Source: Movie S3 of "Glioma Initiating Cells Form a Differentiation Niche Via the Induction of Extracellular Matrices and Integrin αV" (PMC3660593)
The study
The authors grow glioma initiating cell (GIC) clones, derived from tumours of malignant glioma patients, as floating spheres. They add serum (10% FCS), a standard way to induce differentiation, and test whether integrins and extracellular matrix play a part in the response.

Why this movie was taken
It is one of a set of six comparing serum-stimulated spheres treated with control IgG, antibodies against integrin α2 or αV, or one of three peptides. Here a GIC sphere was pre-treated for 30 min with a blocking antibody against integrin αV, then placed in serum-containing medium in a non-coated dish. Single panel, greyscale transmitted-light time-lapse, no fluorescent marker; Olympus IX81 microscope with CO2 incubation. The clock at bottom right runs from 00:00:00 to 21:59:35 (read as h:min:s), 75 frames, about 18 min apart if evenly spaced. No scale bar is visible in the first and last frames; the GIC clone is not stated.

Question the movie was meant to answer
How do the shape of the sphere, its attachment to the dish and the movement of its cells behave over about 22 h in serum with this antibody present?

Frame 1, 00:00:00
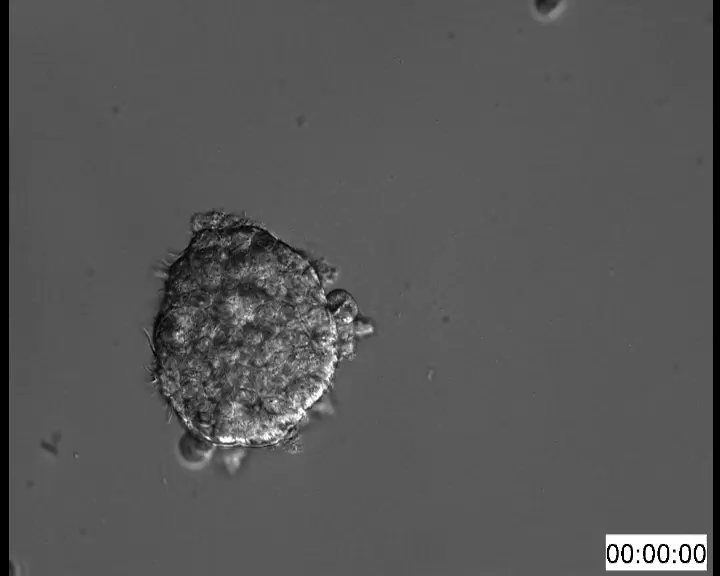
Glioma initiating cells in serum-free culture hold to one another rather than to the dish, so they grow as a floating sphere. Here the cells are still in that state: they are packed into one compact, slightly pear-shaped aggregate whose smooth, taut border suggests that cell-cell adhesion and cortical tension dominate. None has spread onto the surrounding dish.

The surface cells are nonetheless active or primed to explore. Fine, hair-like protrusions, probably filopodia or retraction fibres, stand out along one flank, and short ruffled or wedge-shaped projections, probably lamellipodia, extend elsewhere. A few rounded cells cling to the rim; one still image cannot show whether they are leaving, dividing, dying or simply loosely attached.

Serum brings differentiation signals as well as vitronectin and fibronectin, which can coat plastic. In other adherent cells, αV integrins bind the RGD motifs of these proteins and link them to actin through focal adhesions, letting cells grip, pull and crawl. The antibody should block that link, leaving other receptors, such as β1 integrins paired with other α chains, to compensate if they can. The test is whether the sphere can still attach, flatten and release migrating cells. Contact beneath it cannot be judged from this view.

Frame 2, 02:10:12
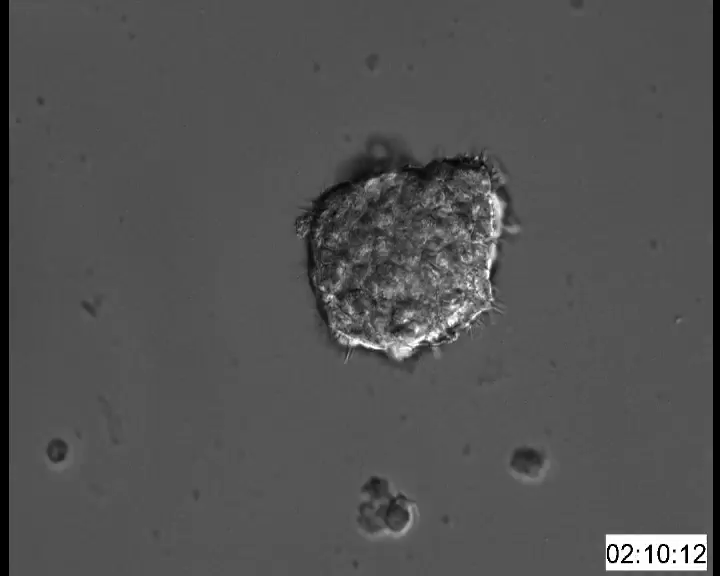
The sphere is still held together by its own cells and has not settled into firm adhesion two hours into serum. It lies elsewhere in the field, and because its displacement differs from that of a recognisable fleck nearby, a stage shift alone probably does not explain it. Drifting or rolling is more likely than crawling, since no cells have spread out ahead of it.

Its pear shape has become squarer, with no clear gain in area. Rotation of an uneven aggregate could do this, as could surface cells changing their contractility or pulling at a few weak contacts. Fine spikes still bristle from the border, especially at the corners, so blocking αV has not abolished actin-based protrusion. What seems missing so far is the grip that turns protrusion into spreading, although two hours may simply be too early.

The conspicuous rounded cells are no longer at the same places on the rim. Rounded cells now lie apart from the sphere, but they could have been shed or merely come into view, and none has spread.

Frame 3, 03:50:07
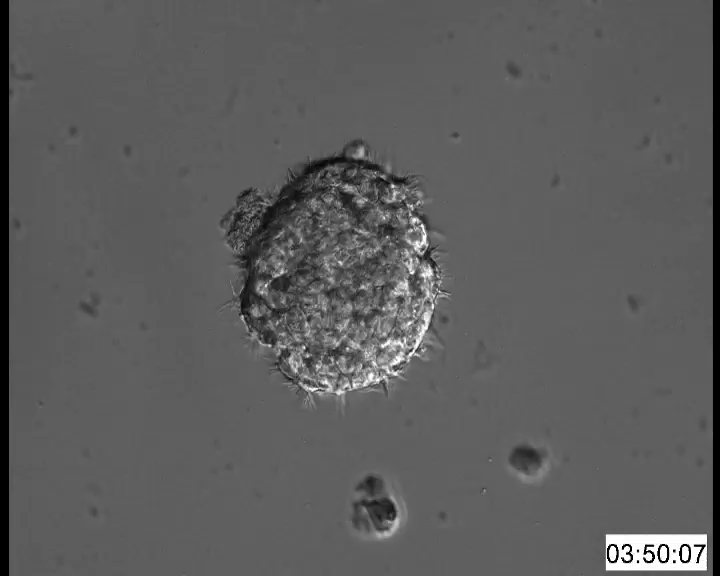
Nearly four hours into serum, the sphere is still mobile and cohesive, with no lasting grip on the dish. It has moved by roughly a third of its width while the two nearby rounded bodies have hardly shifted, which strengthens the case for drifting or rolling over a stage shift. No spread cells lead the way.

The corners have given way to a rounded oval, as expected if cell-cell adhesion and cortical tension are unopposed by firm anchors, although rotation could present a different face. Its outline is slightly larger, but this need not mean flattening. Fine spikes now ring most of the border and individual surface cells bulge more distinctly, so actin-driven protrusion continues with αV blocked. The protrusions apparently do not mature into adhesions that support spreading, though a control is needed to blame the antibody.

A granular clump on one flank is more prominent; it may be loosened or dying cells, or have rotated into view.

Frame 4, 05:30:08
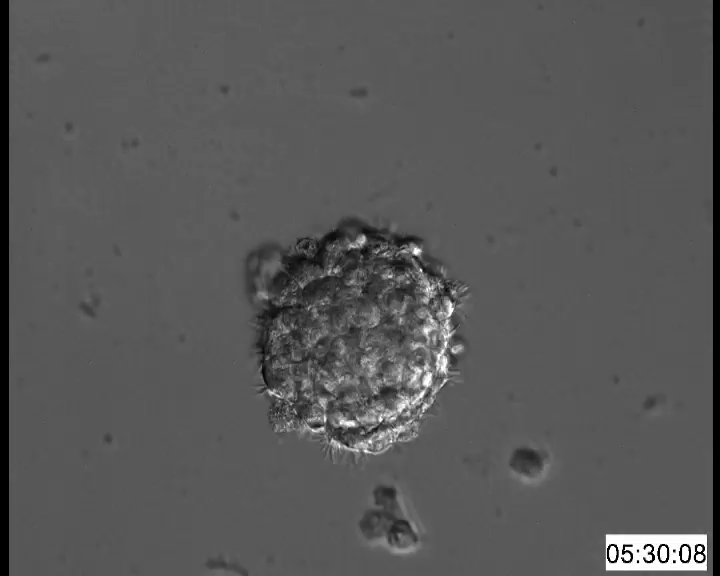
The sphere still has no lasting grip on the dish at five and a half hours. It has travelled roughly another third of its width, while the lone rounded body beside it and a fleck on the dish have stayed almost still, so the sphere itself moved. It probably rolled as well. A granular clump now sits further round the same flank, while a blurred lobe at a different height lies near the clump's old position; which of these is the old clump is uncertain.

The outline has not widened, and no cell has spread onto the plastic, so cell-cell cohesion still outweighs adhesion to the dish. Surface cells now stand out as separate rounded bumps. They may be rounding up through cortical contraction or loosened junctions, but rolling or a focus change could also reveal them. Spikes persist around much of the rim, so the cells keep probing without visible traction.

The nearby cluster has rearranged into three rounded bodies, none clearly spread.

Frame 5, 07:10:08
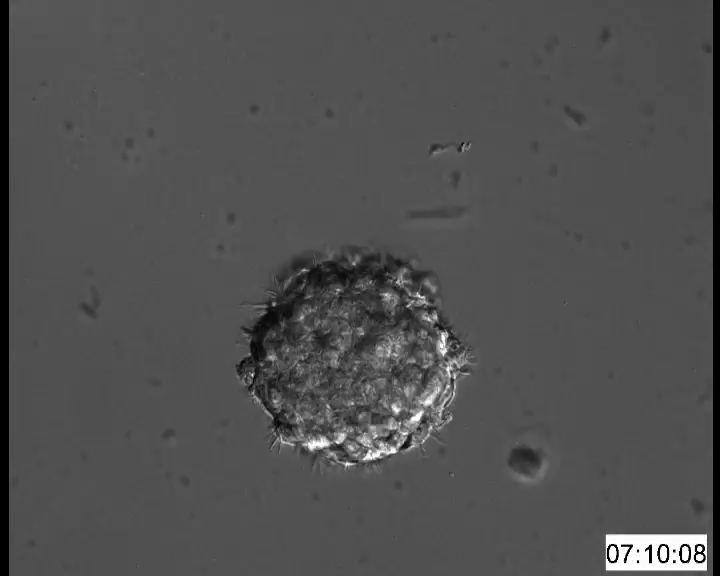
The sphere has slowed rather than visibly anchored: it has shifted only about a tenth of its width, against roughly a third in each of the two previous intervals, while the lone rounded body and a fleck on the dish stayed put. Weak contacts beneath it could be adding drag, but the disturbance that moved it may simply have eased. No cell has spread onto the plastic, so firm adhesion is still not evident.

The aggregate is broader one way and shorter the other, giving a rounder profile. The blurred lobe and granular clump are no longer where they were, though a small knob remains on that flank. Cohesion and cortical tension may have drawn loose cells in, but shedding or rotation could also explain this. Spikes persist, some long, with clusters at corners joined by taut edges; these could be early tethers, although similar spikes project freely elsewhere.

The three-body cluster has left its place, as expected of unanchored cells or debris; its fate is unclear.

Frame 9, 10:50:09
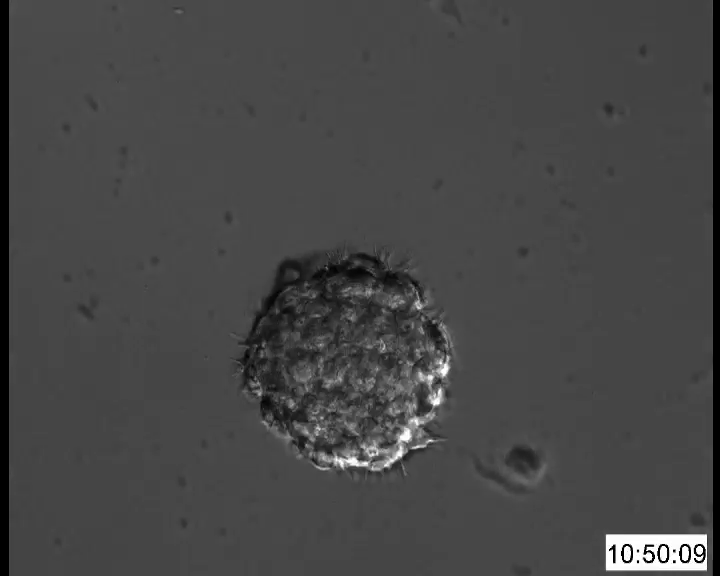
The sphere now stays in place yet still does not spread: over more than three and a half hours its centre hardly moves and its outline gains no area. Weak contacts hidden beneath it may be holding it, or the forces that moved it may have eased. Its surface still changes quickly. Rounded cells bulge from opposite flanks late in the interval, and within about 20 minutes one is no longer evident and the other is hard to follow. Turning on the spot would explain this better than cells leaving, since none appears nearby, but contraction or reintegration is possible. If it is turning, any grip must be weak or narrow.

The corner spike clusters and taut edges have not persisted, which weakens my suggestion of early tethers. A pointed, wedge-like projection has just appeared on the flank facing the lone rounded body, so cells still extend protrusions with αV blocked, but none has advanced onto the dish. That body has gained a curved strand, perhaps a cell process, but more likely drifting debris caught against it, since a similar-sized strand has left its place nearby.

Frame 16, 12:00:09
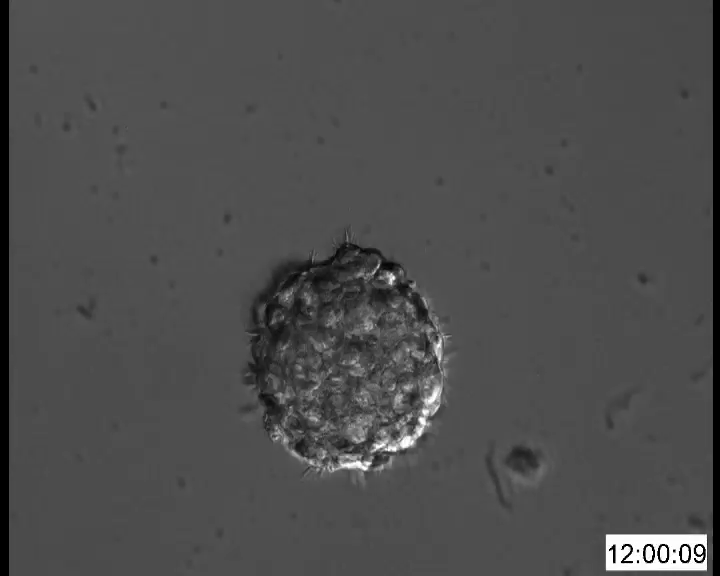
The sphere is probably making its first visible foothold. From about 11:40 an out-of-focus process reaches out below the rim, at the level where the dish lies, on the lower flank away from the lone body. It keeps its place to 12:00 while surface cells rearrange above it. A loose strand and a dark fleck drift well across the field over 70 minutes, yet the sphere's centre hardly moves. With αV blocked, other integrins or residual αV could provide this narrow grip, although debris caught beneath the rim is not excluded.

The sphere becomes narrower and slightly longer without gaining area, so cohesion and tension still prevail. From about 11:30 a knob of surface cells rises at one end and broadens into a blunt cap. The cap and a granular bump on the side flank keep their places for the last half hour, so turning has probably slowed and the cap may be a local rearrangement.

The wedge-like projection is lost within about 10 minutes, and rim spikes persist; those higher protrusions do not become lasting footholds. The strand beside the lone rounded body has swung away from its edge, favouring debris over a cell process.

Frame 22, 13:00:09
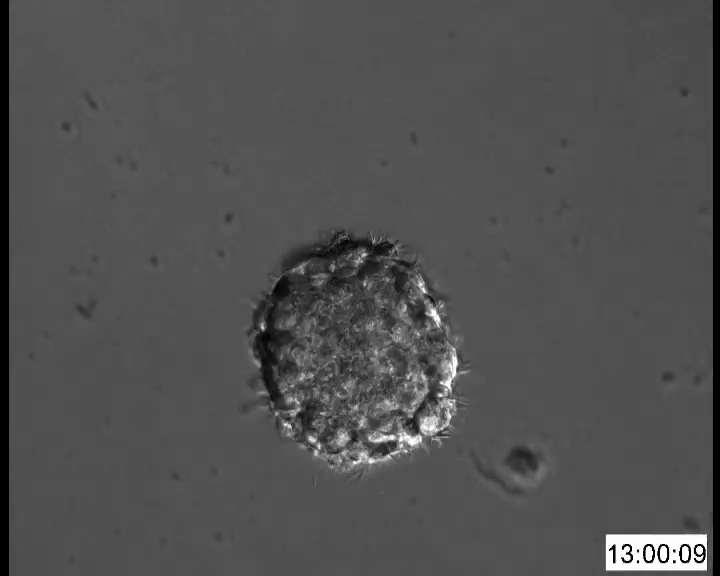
The sphere still holds together without spreading, while individual surface cells push out and disappear from the rim. A cell on one flank bulges progressively over about 30 minutes until it stands almost clear of the border, then is no longer visible there 10 minutes later. A neighbouring granular bump remains at about that time and no new free cell appears, so retraction into the aggregate seems likelier than whole-sphere turning or shedding, although the cell could have moved beneath or above the rim. By 12:50 another rounded cell bulges from the lower flank facing the lone body and is still there at 13:00.

The blurred basal process on the opposite lower flank keeps its tip in the same place for the whole hour, and that tip darkens as if slightly splayed. This favours a real, narrow contact with the dish over simple resting.

The blunt cap flattens, so it was a transient rearrangement. The sphere becomes slightly broader and more angular, too small a change to call spreading. Spikes cluster at the former cap, but no lamella follows them onto the dish. Protrusion and contractility remain active, and traction seems limited to one slender foot.

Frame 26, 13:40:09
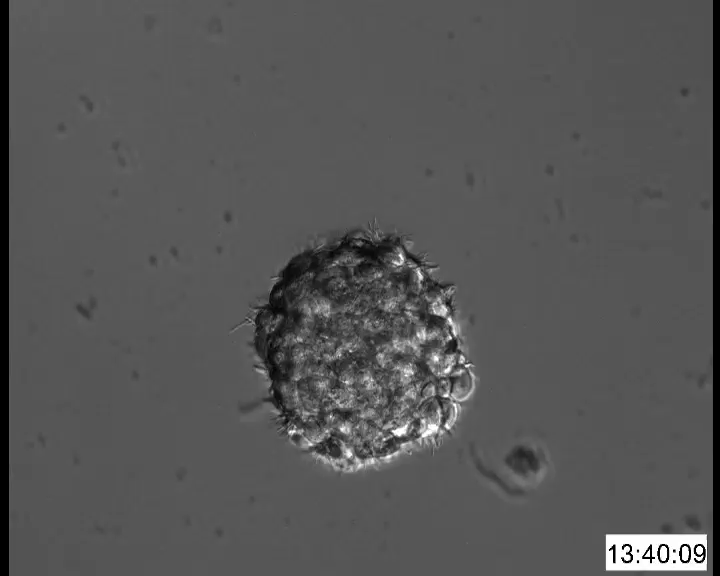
The sphere remains cohesive and in place, but some surface cells now form smooth, clear blisters. On the flank nearest the lone body, one appears by 13:30, and by 13:40 it is part of a cluster of two or three domes. Their thin, spike-free edges suggest membrane blebs, which form when cortical pressure pushes weakly attached membrane outward. In many cells ordinary blebs retract within a minute or two, so a dome this large still present 10 minutes later could instead be a swelling or dying cell. Rounded daughters of a division are possible too, but no division is visible.

On the opposite flank, a rounded cell stands out by 13:20 and is flatter by 13:40, with spikes around it, more consistent with drawing back in than with shedding. The bulge that faced the lone body at 13:00 is no longer distinct 10 minutes later, so it too was transient. Tension and protrusion thus keep reshaping the surface. Only the slender basal process on the lower flank keeps its place, and no lamella spreads onto the dish.

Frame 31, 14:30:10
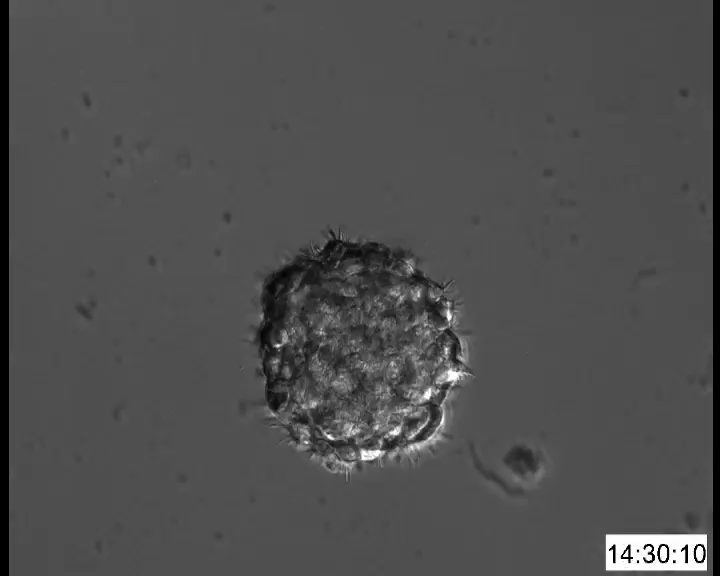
The sphere draws its blisters back in and settles into a slightly rounder, more compact shape, so cohesion and cortical tension still prevail. The largest dome, on the flank nearest the lone body, looks more granular by 13:50 and is gone by 14:00, with spikes where its smooth edge had been. A lower dome lasts until about 14:10, then gives way to crescent-shaped profiles along the rim. No new free cell appears, which makes shedding less likely. The reversal favours slow, bleb-like swelling that the actin cortex recaptured over a terminally swollen, dying cell, although domes could have moved out of the focal plane.

Surface cells now bulge less across the aggregate, probably because some flatten against their neighbours, but a focus change could also smooth their relief. Spikes still ring the border, and a pointed projection appears on the former blister flank by 14:30. With αV blocked, these cells keep protruding, yet none spreads onto the dish and the sphere barely moves.

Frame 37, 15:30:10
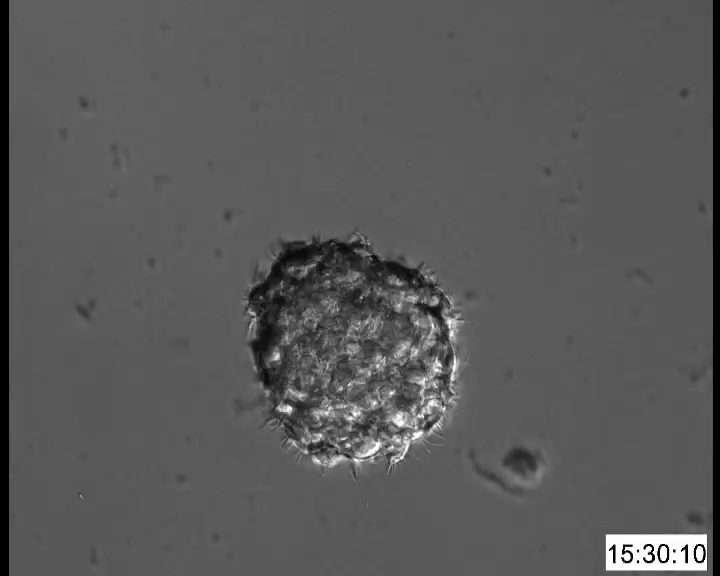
The sphere keeps probing its surroundings without converting protrusion into spreading. On the flank above the lone body, the pointed projection seen at 14:30 is joined by a second at 14:40, with a concave, taut-looking edge between them. Actomyosin tension between two protruding cells, or between weak contacts, could shape such an edge. The edge is lost by 14:50, while a spiky bump remains near the first projection until about 15:10, outlasting the earlier wedge. By 15:20 that flank is nearly smooth, so if it gripped the dish at all, the grip did not mature into a lamella.

The crescent-shaped profiles on the lower flank also fade, while a spike cluster appears on the opposite upper flank at 15:20 and a pointed tuft is visible beneath at 15:30. Activity therefore shifts around the rim, although slight turning could contribute. Rounded relief returns at the lower rim, so the flattening I suggested at 14:30 was at most temporary. The outline gains no clear area, and the sphere moves only slightly, still cohesive with αV blocked.

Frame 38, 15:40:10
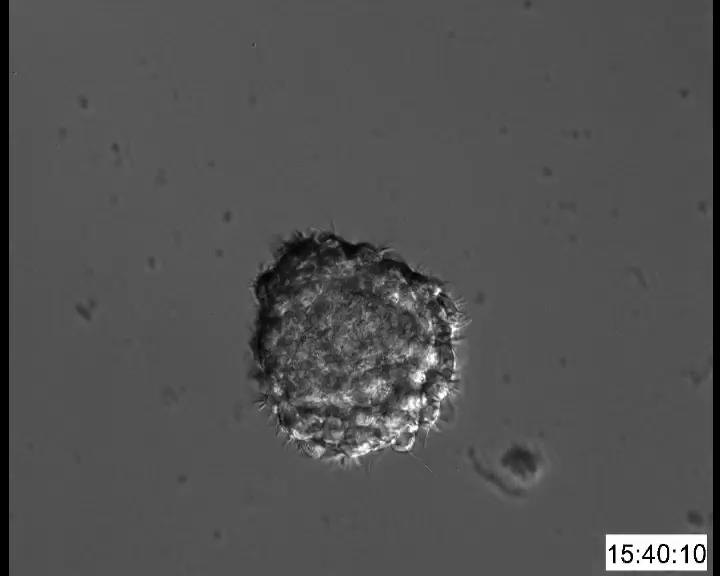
The sphere is still cohesive and in place, but its surface is again remodelled within 10 minutes, and its one visible basal process nearly vanishes. That blurred process had held the same spot on the lower flank away from the lone body for about four hours; it was still present at 15:30 and is barely traceable now. The foot probably lost its hold or retracted.

On the lower flank facing the lone body, the pointed tuft gives way to a smooth-edged dome, probably a bleb or a rounded surface cell. From beside it extends an unusually long, thin fibre, about an eighth of the sphere's width. A retraction fibre would be expected to stay pinned where the tuft's tip had been, but this one ends elsewhere, so a newly extended filopodium seems more likely. Turning could also have brought it into view.

The upper spike cluster is no longer in its place, and the opposite shoulder has flattened beside a bristling corner. The surface pattern changes so broadly while the lone body stays still that slight turning or tilting is plausible, which fits the loss of a narrow grip. No lamella follows the fibre onto the dish, so with αV blocked the cells reach outward without spreading.

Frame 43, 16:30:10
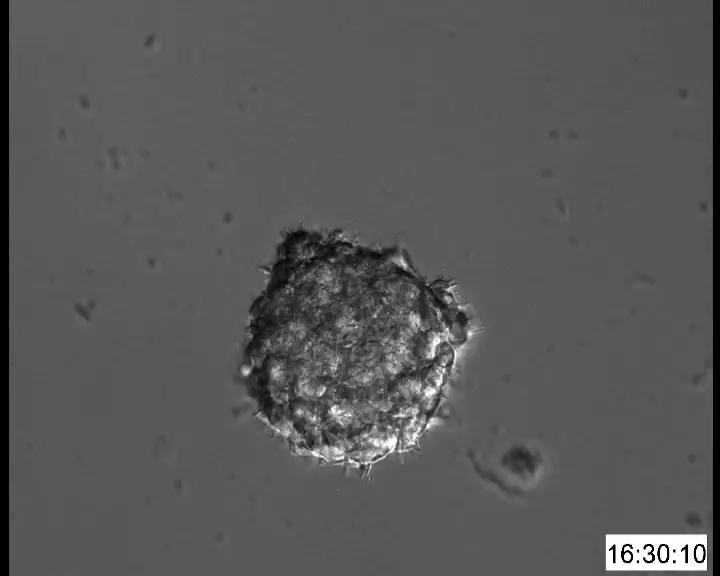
The sphere still does not spread as a sheet, but it regains its foothold and becomes a broader, more angular body. At 16:00 a blurred, branched process reaches out below the rim on the lower flank away from the lone body, where the earlier one had faded, and its tip remains until 16:30. Because it fades and then re-forms joined to the rim, it is more likely a cell's basal foot than debris.

From 16:00 a spiky knob builds at the upper end, and by 16:10 a nearly straight edge runs from it to a second bulge on the flank above the lone body. Both corners last to 16:30, outliving most earlier projections, so local bulging under cortical tension now explains them better than rapid turning. The outline has grown by about 8% since 15:40, partly through these bulges.

The long fibre is gone by 15:50, as expected of a filopodium that found no lasting hold. The dome beside it persists to 16:00 and is lost by 16:10, long for an ordinary bleb, so a rounded surface cell or slow swelling is likelier. A blurred dome then appears on the edge between the corners, largest at 16:20 and reduced to a small wedge by 16:30, probably another bleb-like swelling.

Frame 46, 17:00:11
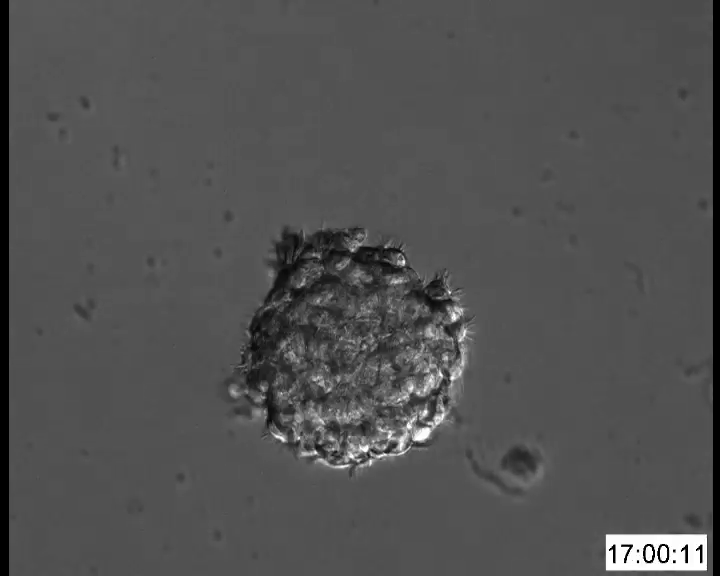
The sphere stays cohesive and in place while surface cells round up and break the straight edge that joined its two corners. The small wedge on that edge is gone by 16:40. A spiky bump stands there by 16:50, and by 17:00 it is a smoother, rounded cell beside a notch. Cortical contraction or loosened junctions could produce this.

Both corners persist, which further supports local remodelling over rapid turning. By 17:00 the upper one is a ragged cluster whose outer tufts are out of focus, probably because they reach down toward the dish; this may be a second foothold.

Surface cells stand out more individually by 17:00, although focus may contribute. On the flank away from the lone body, small rounded bodies become clearer at the rim; they could be blebs, loosened cells or debris, and none has clearly separated. The blurred basal process still shows beneath them. The outline is only slightly larger than at 16:30, and no lamella advances. With αV blocked, contractility and protrusion continue, with grip apparently limited to narrow sites.

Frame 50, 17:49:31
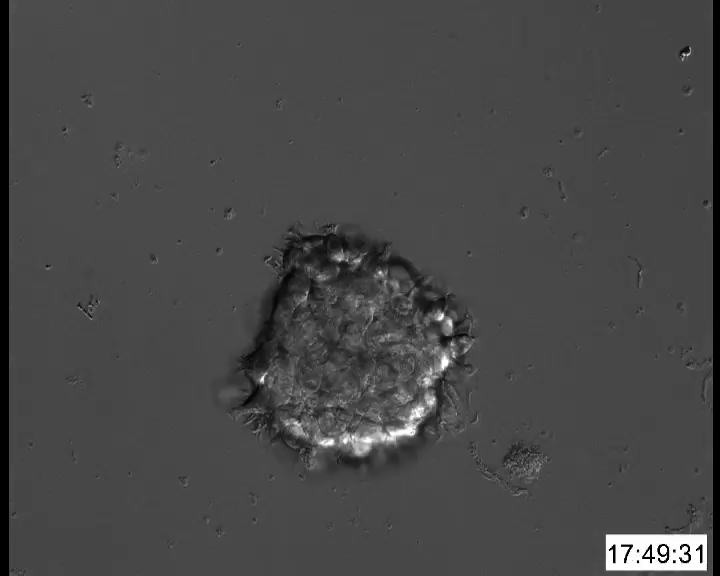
The focus has dropped to the dish by 17:49, showing the sphere's underside sharply for the first time: some cells there have small, thin feet on or very near the plastic. Finger-like fans extend from the lower flank away from the lone body, exactly where the blurred basal process lay, so this site has probably been used, with one lapse, for about six hours. The upper-end tufts also match the blurred corner seen at 17:00. A thin, flat fringe lies on the side facing the lone body, with another tuft at the side. Straight or slightly concave edges run between several, as expected if actomyosin pulls between a few anchors. Residual αV activity or other integrins could provide this grip.

The higher plane could have hidden feet tucked under the sphere, so the age of the fringe and side tuft is unknown. Even so, no broad sheet or migrating cells surround the sphere.

Before the refocus, a smooth dome swells on the lower rim by 17:10 and is smaller by 17:39, bleb-like but long-lived. A rounded body on the opposite flank protrudes further by 17:39; its blur at dish level suggests it hangs above the plastic. The lone body is a granular heap, probably a dead cell or debris.

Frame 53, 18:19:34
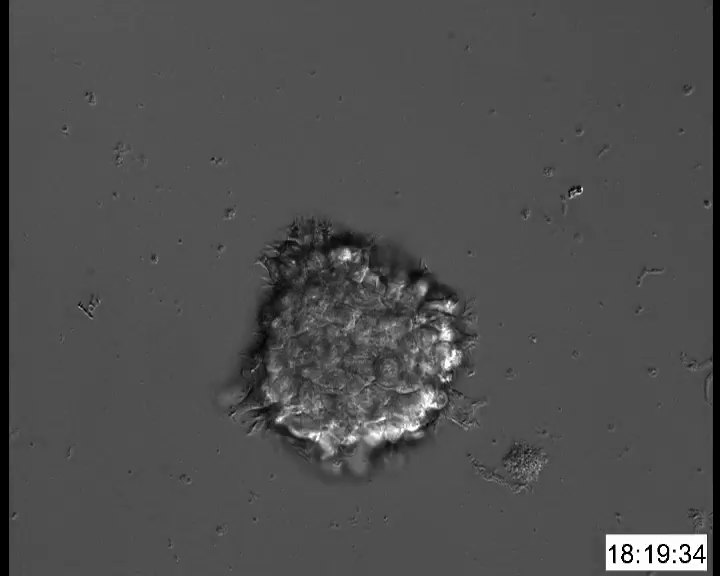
The sphere is holding the dish through a few small, restless feet rather than spreading. The finger-like fans on the lower flank away from the lone body change shape but keep their site for all 30 minutes, while a loose bright fleck drifts across the field. This makes real, local anchorage more likely than simple resting.

The fringe facing the lone body turns over faster. By 17:59 it has shrunk to a knob and scattered remnants, by 18:09 thin branched processes occupy the site, and by 18:19 these form a small, pointed fan. Actin protrusion followed by retraction from weak adhesions would fit, perhaps through other integrins or incompletely blocked αV. Upper-end tufts also become more splayed, whereas the compact tuft on the side breaks up into short spikes by 18:09.

Blurred domes bulge from the lower rim, probably blebs or rounded cells above the dish. The feet do not merge into a sheet, no cell leaves, and the outline scarcely enlarges, so cohesion still outweighs traction.

